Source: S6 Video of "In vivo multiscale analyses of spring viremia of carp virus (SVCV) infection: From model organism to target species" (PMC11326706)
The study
The authors build recombinant SVCV, a fish rhabdovirus, carrying fluorescent or luminescent reporters, and use it to follow infection in carp and zebrafish and the innate immune response in zebrafish larvae.

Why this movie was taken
It belongs to a set of four comparing wounded larvae with and without virus (S4 and S5 mock-infected, S6 and S7 infected). A Tg(mpx:GFP)i114 zebrafish larva, 3 days post fertilization, received a crescent-shaped laser injury (photoablation) to the trunk epidermis just above the urogenital aperture. It was then bathed in rSVCV-mCherry for 1 h, rinsed, and mounted anaesthetised in agarose, in lateral view. Green: neutrophils (mpx:GFP). Red: mCherry made by the virus in infected cells; elsewhere the paper notes background red signal from yolk. Single-panel confocal time-lapse of the wound site. The caption gives 4 to 22 h after injury (2 to 20 h after infection); the printed clock starts at 0 and runs to 19.008 h. Methods state one stack every 2 min for 18 h. No scale is given.

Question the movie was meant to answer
How do neutrophil numbers and positions at the wound site change over time in a virus-exposed larva?

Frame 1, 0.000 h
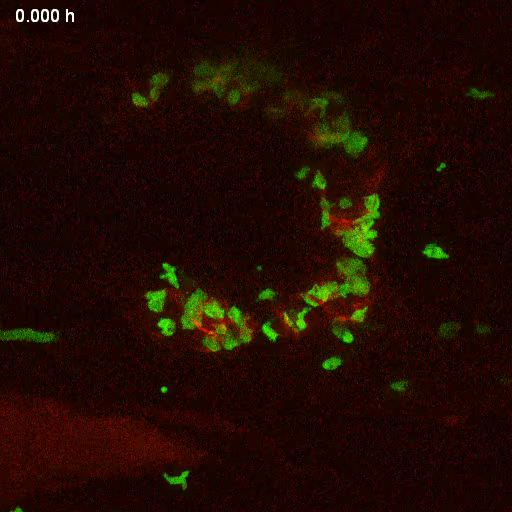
The larva is responding to a sterile skin injury while a virus may be gaining a foothold. In zebrafish generally, damaged epidermis releases cues such as hydrogen peroxide, ATP and chemokines, which draw neutrophils out of the circulation and haematopoietic tissue. They crawl to the wound, clear debris and microbes, then die there or migrate away as inflammation resolves. SVCV bathed over broken skin could prolong or redirect that sequence, by infecting cells that then release new attractants, so the movie asks how long neutrophils stay and where they go.

By about 4 h after injury, recruitment is already well advanced: several dozen mpx:GFP neutrophils trace the crescent cut, packed into clusters along its arc, while the skin it encloses is nearly empty. They are therefore gathering at the damaged tissue itself. Rounded cells predominate in the clusters, whereas a few outside are elongated or branched, shapes typical of crawling neutrophils.

Thin streaks in the mCherry channel run among the clustered cells. At only 2 h after infection, these are more probably autofluorescent damaged tissue than viral mCherry, which needs time to be made and mature. The diffuse ventral wedge is probably the tapering yolk extension, so infection is not yet demonstrated.

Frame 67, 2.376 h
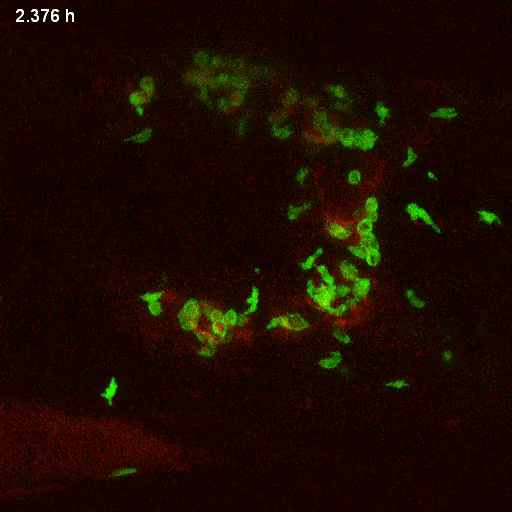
The wound is holding its neutrophil population while individual cells keep moving, so this looks like turnover rather than resolution. Between about 4 and 6.4 h after injury, clusters persist along the whole cut, but their packing changes: the ventral cluster thins somewhat, while elongated cells gather in a tight knot at the ventral-caudal bend. That knot could be local swarming, in which neutrophils elsewhere attract one another with signals such as leukotriene B4, though chance crowding is possible.

Motile, elongated or branched neutrophils cross the enclosed skin and patrol the tissue caudal to the cut, where more are now scattered. Their tracks are too sparsely sampled to separate arrivals from departures.

Several rounded cells that stay put on the arc now show GFP-poor centres, probably large vacuoles. In the ventral cluster some surround mCherry-channel signal, consistent with engulfed autofluorescent debris. That signal stays confined to the damaged tissue, without clear new infected cells.

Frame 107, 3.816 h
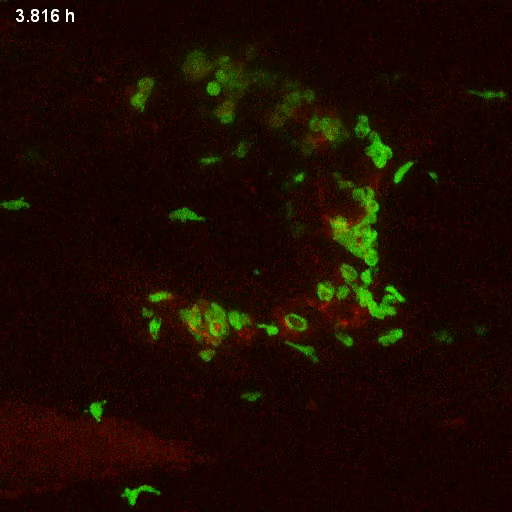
The wound now holds two neutrophil behaviours side by side: mobile cells that gather and leave within minutes, and rounded cells that stay put. The knot at the ventral-caudal bend loosens within about 15 min, supporting a brief swarm whose attraction faded, although chance crowding is still possible. From about 3.1 h, neutrophils midway along the caudal arm are instead packed into a dense wedge that persists to 3.8 h, beside mCherry-channel streaks. Damaged or dying cells there are probably sustaining a local attractant.

The vacuolated cell between the ventral cluster and the bend remains in place while elongated neutrophils come and go beside it. Such resident cells may be occupied with engulfed material or losing motility before death. Other neutrophils still crawl through the enclosed skin and beyond the wound, so turnover continues without obvious resolution nearly 8 h after injury. The mCherry signal remains confined to damaged tissue and the yolk region, with no convincing newly infected cell.

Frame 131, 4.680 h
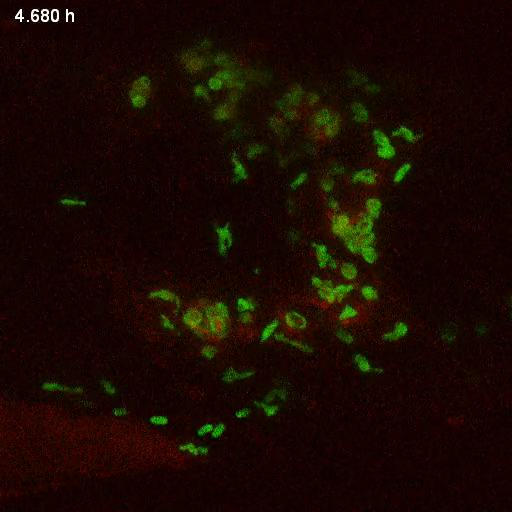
Nearly 9 h after injury the wound still exchanges neutrophils, but the cut is starting to lose its hold. Its share of the imaged mpx:GFP area has slipped from about 80% in the first hour to about 65%, while the total is almost unchanged, so cells are spreading outward rather than disappearing. The dense wedge on the caudal arm outlasts its neighbours, keeping its core while a few cells at its edges rearrange. By contrast, neutrophils at the ventral-caudal bend spread apart, leaving mostly separate cells. Such different lifetimes suggest that attraction is local, probably sustained by damaged tissue within the wedge.

At 4.68 h, small, regularly spaced GFP ovals trace a curve along the dorsal edge and tip of the yolk extension. Most were absent 2 min earlier, and a similar row at 4.57 h also lasted a single frame. One fast cell, probably carried in a vessel and imaged at successive depths, explains this better than a group of crawling neutrophils.

The vacuolated cell on the ventral arm stays put as mobile neutrophils briefly press against it and leave, perhaps inspecting it. The mCherry pattern is essentially unchanged.

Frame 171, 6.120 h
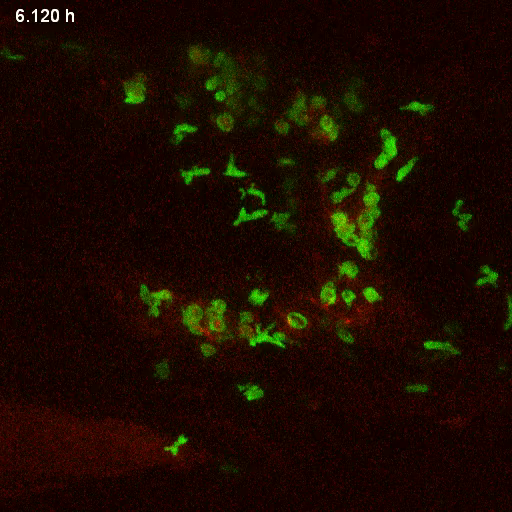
About 10 h after injury, the neutrophils are separating more clearly into a resident population on the cut and a roaming one around it: the cut now holds about 60% of the imaged GFP area, and the enclosed skin's share has roughly doubled since the start. The rounded cells of the ventral cluster and caudal wedge hold their places for the whole interval. At the ventral-caudal bend, three rounded neutrophils left by the loosened knot also stay put, and one now has a GFP-poor centre, so residency may follow arrest and uptake of debris.

Roaming neutrophils change position within 15 min. The row along the yolk extension is gone by the next frame, as expected for one fast cell rather than a crawling group. True crawling looks different: three neutrophils cross the enclosed skin rostrally in single file at 5.1 h, keeping their order over several frames, and several branched cells occupy its dorsal half by 6.1 h.

Neutrophils repeatedly press against the vacuolated cell, one curling along it near 5.9 h, yet it remains intact. About 8 h after infection, mCherry still shows no clear new infected cell.

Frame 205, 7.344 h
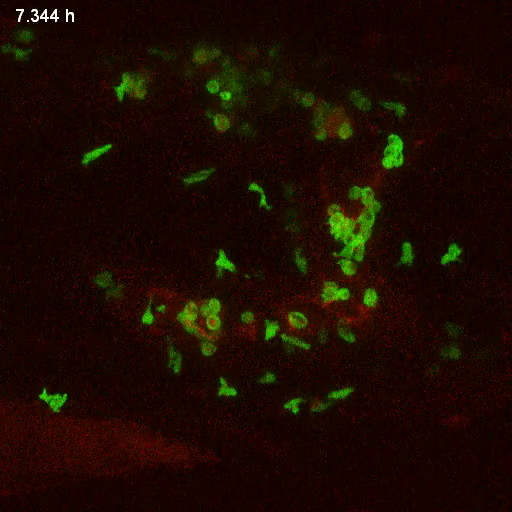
About 11 h after injury, the wound is still adding to its resident population, most clearly in the caudal wedge. A rounded neutrophil at its dorsal edge draws close enough to join it, and by 7.3 h a branched cell has spread across its ventral tip. Neutrophils now nearly ring a core of mCherry-channel signal, probably debris sustaining local attraction. At the bend, two of the three resident cells come together.

A branched neutrophil in the enclosed skin stays almost in place for an hour while reshaping its arms, so protrusion does not always mean migration. The vacuolated cell remains intact after more contacts.

At 6.3 h, evenly spaced small dots line up rostral to the ventral cluster for a single frame. Like the row along the yolk extension at 4.7 h, they are probably one fast cell, perhaps in a vessel, caught in successive optical slices.

In the dorsal-caudal cluster, an mCherry-channel patch becomes clearer between rounded neutrophils. It could be early infection, but exposed autofluorescent debris is equally plausible; mock-infected larvae show similar patches at the cut.

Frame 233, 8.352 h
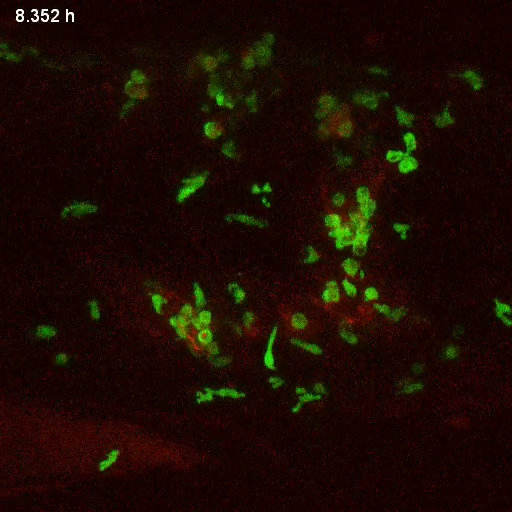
About 12 h after injury, the wound keeps its resident neutrophils, but some of those residents are changing state. In the enclosed skin, the branched neutrophil that had been reshaping in place stays put, then thins at its waist and by 8.35 h shows as three separate pieces. It may be breaking up as it dies, although bridges too thin or too far out of focus to see could still join them.

The vacuolated cell on the ventral arm is pressed by a mobile neutrophil from 7.5 to about 7.85 h. It outlasts the contact but becomes smaller and more evenly GFP-filled by 8.35 h, so its vacuole may have shrunk, unless the optical section moved off it.

At the dorsal end of the caudal arm, a tight clump opens into three lobes joined at their bases, while roaming neutrophils appear nearby. The caudal wedge and ventral cluster persist, so local loosening is not yet resolution. The dorsal-caudal mCherry patch has not spread, leaving early infection there unsupported.

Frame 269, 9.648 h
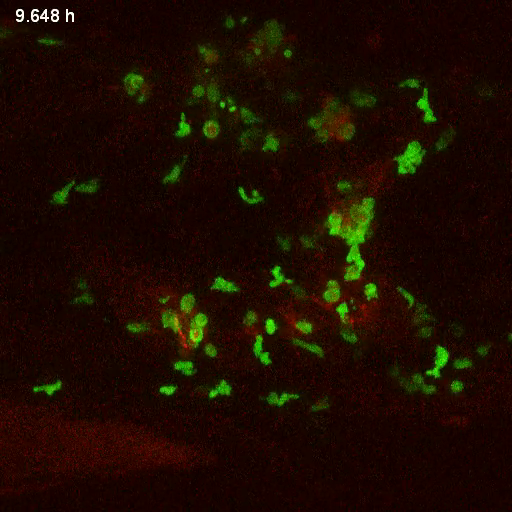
Nearly 14 h after injury, the wound is repacking the neutrophils it still holds while others disperse: the cut keeps just under half of the imaged GFP area, against four fifths at the start, with no fall in the total. The lobed group at the dorsal end of the caudal arm opens into four rounded lobes meeting at a point, probably four neutrophils in contact, holds that shape until about 9.0 h, then closes into a compact clump. The caudal wedge also tightens, and by 9.65 h a chain of neutrophils links it to a rounded resident nearer the bend, consistent with persistent local attraction. The ventral cluster instead loses some peripheral cells, exposing its mCherry-channel streak, while roaming neutrophils gather ventral-caudal to the cut.

The apparently fragmented neutrophil in the enclosed skin was probably alive: its pieces draw together into a branched cell that keeps reshaping, although a visiting neutrophil could have replaced it. The formerly vacuolated cell stays small and GFP-filled, favouring real shrinkage. Just ventral to it, an elongated neutrophil hardly moves, so elongation alone does not indicate crawling.

Small GFP-positive bodies near the bend may be neutrophil fragments or fine protrusions. mCherry still shows no spreading infection.

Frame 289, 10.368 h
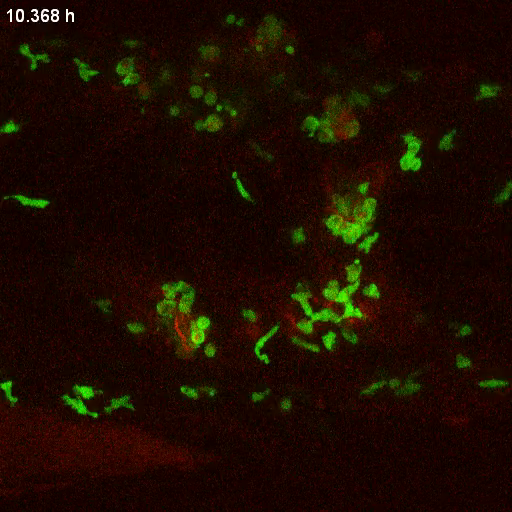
More than 14 h after injury, neutrophils swarm again at the ventral-caudal bend, so the damaged tissue can still trigger bursts of gathering. By 9.9 h, mobile cells ring the formerly vacuolated neutrophil. They shift around it, then by 10.37 h form a branched network reaching caudally to the bend's rounded residents. Both that cell and the elongated one beside it are still in place afterwards. The focus suggests a local cue, perhaps from a stressed resident or the mCherry-channel debris, with neutrophil-to-neutrophil signalling as a possible amplifier.

The chain to the caudal wedge breaks by about 9.9 h, yet the wedge survives, so the link was transient. The dorsal clump reopens, while ventral-cluster cells arch around their exposed streak.

Neutrophils of varied shapes line up dorsal to the yolk extension and, unlike the single-frame rows seen before, stay visible from frame to frame. They move rostrally and caudally about equally often, so this is a shared two-way route rather than a one-way exit. About 12 h after infection, mCherry still shows no clear spread.

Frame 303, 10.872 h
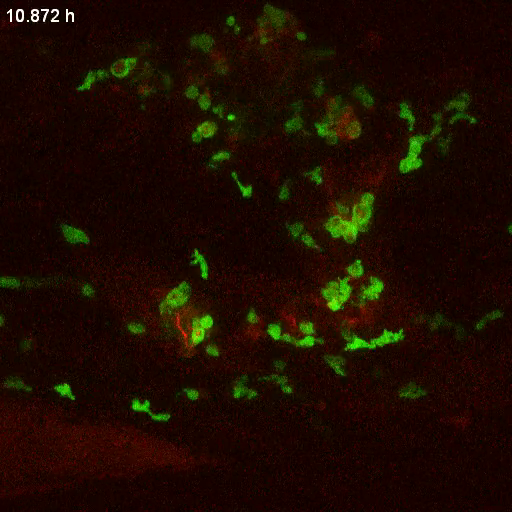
The second swarm at the ventral-caudal bend breaks up almost at once, nearly 15 h after injury. Its branched network splits by 10.44 h and opens out by about 10.55 h, exposing mCherry-channel signal beneath it. The formerly vacuolated neutrophil, its elongated neighbour and the bend's rounded residents remain. Debris may therefore help trigger gathering, but its presence alone does not hold mobile cells; a short-lived signal from a stressed cell or from the neutrophils themselves fits better.

A long, curved neutrophil rostral to the swarm stays until about 10.6 h, then shortens and leaves its position. By 10.87 h other mobile cells are strung along the ventral edge of the bend, so exchange continues.

The caudal wedge outlasts a brief contact on its rostral side. The ventral cluster's arch contracts into a smaller mass, probably after losing some cells. Near the rostral end of the dorsal arm, a rounded neutrophil encloses mCherry-channel signal, consistent with engulfed debris; uptake of infected material is possible, but no infection is seen spreading.

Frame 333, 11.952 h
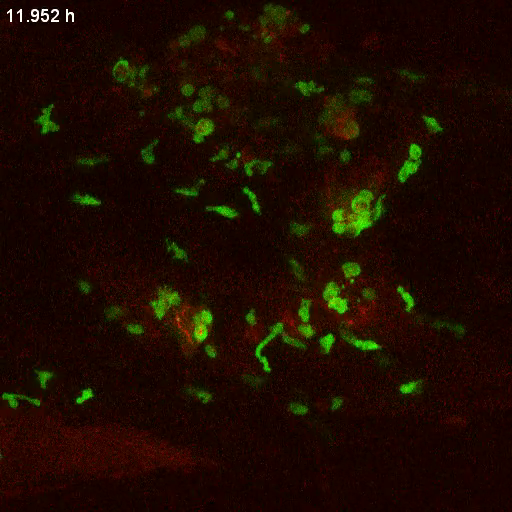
About 16 h after injury, the wound keeps its residents while more roaming neutrophils spread through the enclosed skin and its open rostral side, so inflammation is redistributing rather than clearing. Just ventral to the wound, neutrophils line up at 11.2 h, and similar cells lie progressively farther rostral along the yolk extension by 11.8 h. Rostral steps outnumber caudal ones about three to two, but the net drift is weak, so departure is only possible.

On the ventral arm, a neutrophil stretches into a long, curved thread by about 11.2 h and hardly moves for the next 40 min; it may be wedged in a narrow tissue space or held by its tail. At the bend, the resident group loses its caudal members, and small GFP-positive bodies appear there, consistent with fragmentation or fine protrusions.

The caudal wedge persists, and the dorsal-arm neutrophil still encloses mCherry-channel signal after visits. Neutrophils thin around the dorsal-caudal mCherry patch, which does not spread. A separate, diffuse mCherry-channel glow is strengthening in and dorsal to the dorsal arm, while skin caudal to the wound stays unchanged. Early infection, rising autofluorescence of injured tissue and a focus shift all remain possible.

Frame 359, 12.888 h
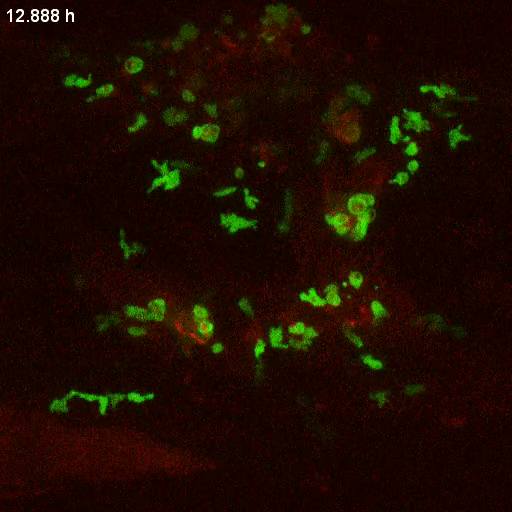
Nearly 17 h after injury, neutrophils are still being drawn to separate spots on the wound, although the cut now holds only about two fifths of the imaged GFP area, half its initial share. At the ventral-caudal bend, mobile cells arch around the small GFP-positive bodies at 12.1 h, bunch up beside them by 12.4–12.6 h, then spread out. Neutrophil fragments may be the attraction, though most bodies remain and uptake is not visible. From 12.56 h, elongated and branched cells also gather dorsal-caudal to the caudal wedge, beside rounded ones already there.

The wedge sheds its elongated outer cells but keeps a rounded core, where GFP-poor centres now stand out, consistent with vacuoles of engulfed material.

The thread-like neutrophil is gone by 12.28 h, leaving a compact cell near its dorsal end; it probably freed its tail and retracted. Neutrophils repeatedly line the yolk extension, ending as a nearly continuous chain, which strengthens the shared-route reading; steps in the two directions are nearly balanced. The diffuse mCherry-channel glow dorsal to the dorsal arm continues to strengthen, but no individual infected cell stands out in it.

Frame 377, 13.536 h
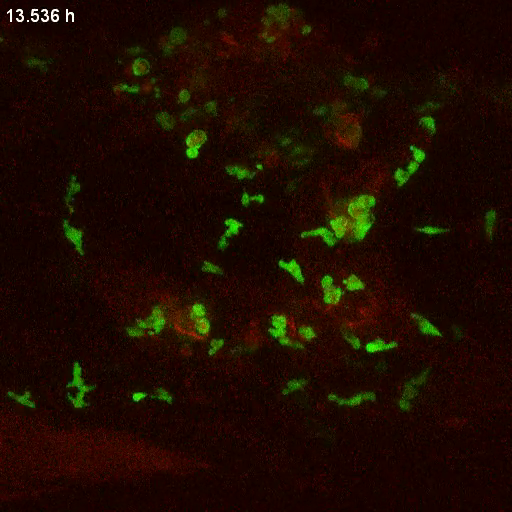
At 17.5 h after injury, the wound still draws in neutrophils, but its gatherings stay brief while rounded residents remain. The crowd dorsal-caudal to the wedge compacts by 13.1 h, then disperses by about 13.3 h, leaving a short string of rounded cells. Any attractant there was probably short-lived. The wedge still attracts cells: a branched neutrophil appears in the enclosed skin near 13.3 h, possibly from deeper tissue, and by 13.54 h one touches the wedge's rostral side.

Another neutrophil crosses the enclosed skin ventrally within about 20 min. By contrast, a forked one barely moves and becomes two lobes joined by a thin bridge, perhaps stuck or breaking up.

At the bend, two rounded residents draw together, and most small GFP-positive bodies are no longer visible afterwards. Uptake is possible, but so is loss from focus. A branched neutrophil slowly detaches rostrally.

The chain along the yolk extension separates, and similar cells now lie farther caudally along the ventral trunk. Caudal steps outnumber rostral ones about three to two, so traffic here now leans away from the yolk. Diffuse mCherry-channel signal dorsal to the wound stays raised about 15.5 h after infection, still without a distinct infected cell.

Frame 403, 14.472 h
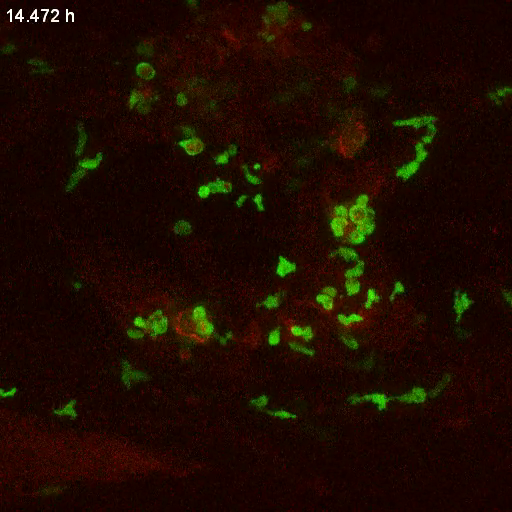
About 18.5 h after injury, the wound still recruits neutrophils while its oldest cluster settles. In the caudal wedge, branched cells touch the rostral side until about 13.9 h, then clear away, leaving a rosette of rounded neutrophils around mCherry-channel signal, some with GFP-poor centres. This fits a stable phagocytic or dying core. Others collect around the bend's rounded residents from 14.0 h, and by 14.47 h a loose string reaches up to the wedge. This renewed link suggests shared or neighbouring attractants.

At 14.0 h a branched neutrophil passes over a small GFP body beside an mCherry-channel patch, and by 14.1 h it moves off bearing a small ringed mCherry-channel inclusion. Both body and patch remain, so it may have taken only a piece, or its inclusion was hidden before. On the dorsal arm, the round partner of the neutrophil enclosing mCherry-channel signal detaches by 14.15 h and meets this carrier. Mobile neutrophils may thus carry engulfed material, debris or possibly infected remains.

The forked neutrophil arches and its bridge thins beyond visibility by 14.5 h, but both lobes hold position, so breakage is not established. A triangular neighbour barely moves. Others now also pass over and ventral to the yolk extension. Dorsal diffuse mCherry-channel signal remains raised and is more sharply bounded, so it may lie in a particular tissue layer.

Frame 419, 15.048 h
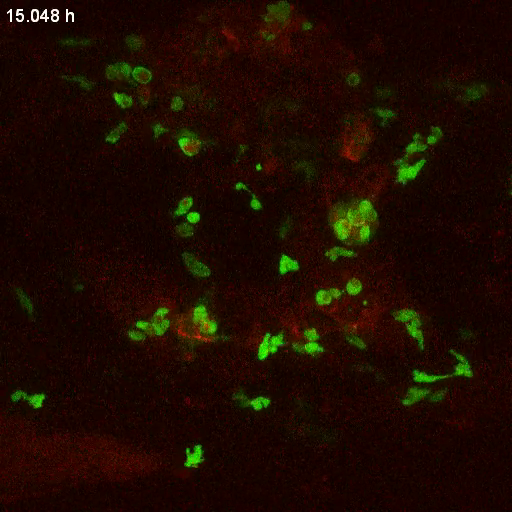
About 19 h after injury, the wound is losing roaming neutrophils from the bend while its oldest cluster changes state. The string to the caudal wedge breaks by 14.6 h and re-forms only briefly, and from 14.65 h elongated neutrophils collect caudal to the bend, then farther ventrally. Rounded residents stay, so this gathering is again short-lived.

Around the wedge's rounded neutrophils, a diffuse GFP haze appears by 14.76 h and persists, giving the rosette a smooth shared outline. GFP leaking from dying neutrophils, or a phagocyte enclosing them, could explain it, but so could a cell spreading over them just out of focus.

The neutrophil with a small mCherry-channel inclusion moves rostrally, its round partner alongside, towards a stationary cell, strengthening the idea that mobile neutrophils carry cargo. Others gather at the rostral end of the dorsal arm.

The forked neutrophil shows two lobes joined by a thin bridge, so it has not broken. Diffuse mCherry-channel signal dorsal to the wound is now clearly above that of skin caudal to it, in a sharply bounded area. It lacks bright single cells, so injured-tissue autofluorescence or the optical plane may explain it as well as infection does.

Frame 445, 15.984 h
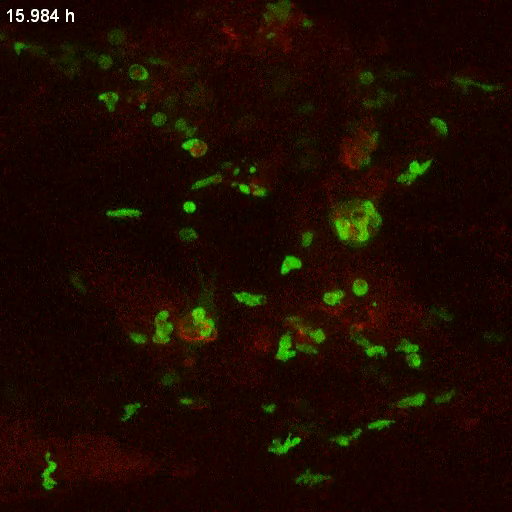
About 20 h after injury, the wound is forming a new focus of attraction around the forked neutrophil in the enclosed skin. The neutrophil with the mCherry-channel inclusion, still carrying it, is among the first to reach it, near 15.3 h. Others follow, and by 15.98 h several small GFP-positive bodies lie there beside cells bearing mCherry-channel inclusions. The bridge persists until about 15.8 h, then one lobe rounds up while the other seems to scatter into small bodies, so the forked cell is probably dying and drawing scavengers. Identities are lost once cells crowd together. The carrier's round partner stays behind, so its companionship was brief.

The caudal wedge keeps its haze and rounded outline while GFP-poor centres become clearer, making a chance overlying cell less likely than leaked GFP or a shared phagocytic enclosure. At the ventral cluster, faint forked GFP strands persist dorsally from 15.2 h, perhaps out-of-focus protrusions.

Neutrophils disperse caudal to the bend, and a string forms from there towards the yolk extension, consistent with rostro-ventral departure without proving it. On the dorsal arm, an mCherry-channel body now sits largely beside its neutrophil, suggesting partial release or rotation. The diffuse dorsal mCherry-channel signal eases, so it is not spreading steadily.

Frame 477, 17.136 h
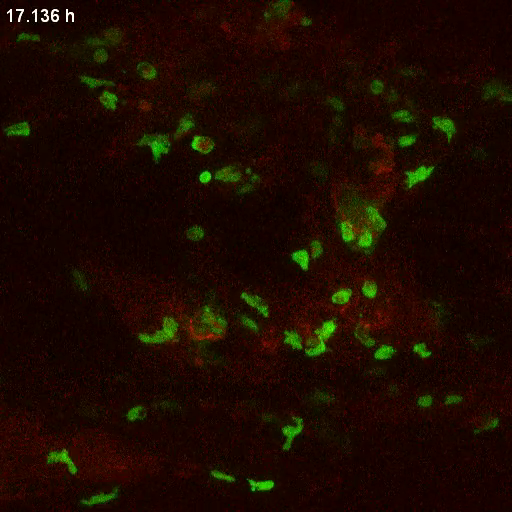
About 21 h after injury, roaming neutrophils still visit while the long-held clusters change appearance. The caudal wedge stays round until about 16.4 h, then opens: fewer bright rounded cells remain, settled ventrally, while GFP haze fans out dorsally. The ventral cluster's neutrophils also dim and blur from about 16.95 h, though its mCherry-channel rim is still clear. The larva is sliding caudally in the field over the same period, so these cells may be slipping out of the optical plane; death with GFP leakage remains possible.

In the enclosed skin, the forked neutrophil's remnant becomes a smooth ball by about 16.3 h and then shrinks to small bodies beside a larger, dim GFP-positive cell, consistent with death and clearance by a phagocyte. The carrier's round partner has edged dorsally to join them. On the dorsal arm, the mCherry-channel body is again ringed by its neutrophil, favouring rotation over release.

Near the ventral cluster, a mobile neutrophil carries a round GFP-poor cavity that stays closed for about half an hour while the cell stretches, rounds and stretches again, so it is probably a vacuole, lost by 16.7 h when the cell curls. The dorsal-caudal mCherry patch loses its compact outline, with no clear infection spread.

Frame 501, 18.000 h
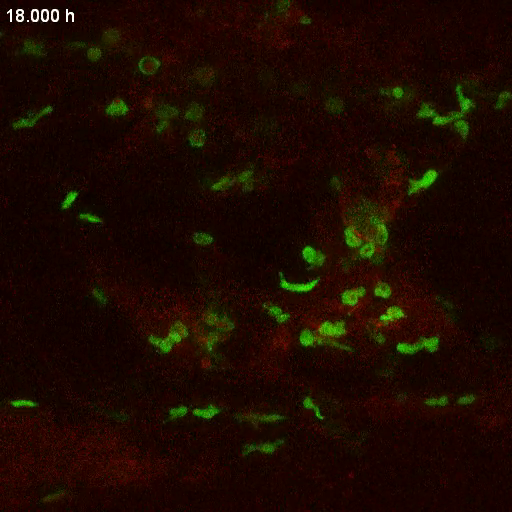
About 22 h after injury, neutrophils are still visiting the wound, while its older clusters look dimmer. The caudal wedge holds three rounded neutrophils in place beneath GFP haze, with clearer GFP-poor centres. In the ventral cluster, neutrophils and mCherry-channel rim blur and fade together, as do the dorsal-arm neutrophil and the yolk, while the bend's residents stay bright. Such joint fading of unrelated structures points to a tilt out of the optical plane, so the apparent drop in neutrophil signal is not good evidence of loss.

In the enclosed skin, the carrier's bright round partner is still present, round and in place, when a branched neutrophil appears nearby at 17.53–17.60 h. It then fades gradually along with its surroundings, so it probably did not resume crawling. A mobile cell presses against the triangular neutrophil's pair from 17.57 to about 17.86 h, and a curved cell just ventral at 18.0 h is probably the same one leaving. Bend residents also receive visits.

Neutrophils again line the yolk extension by 17.86 h, supporting a shared route without establishing departure. On the rostral dorsal arm, a neutrophil thins into a ring around mCherry-channel signal. No infection is seen spreading.

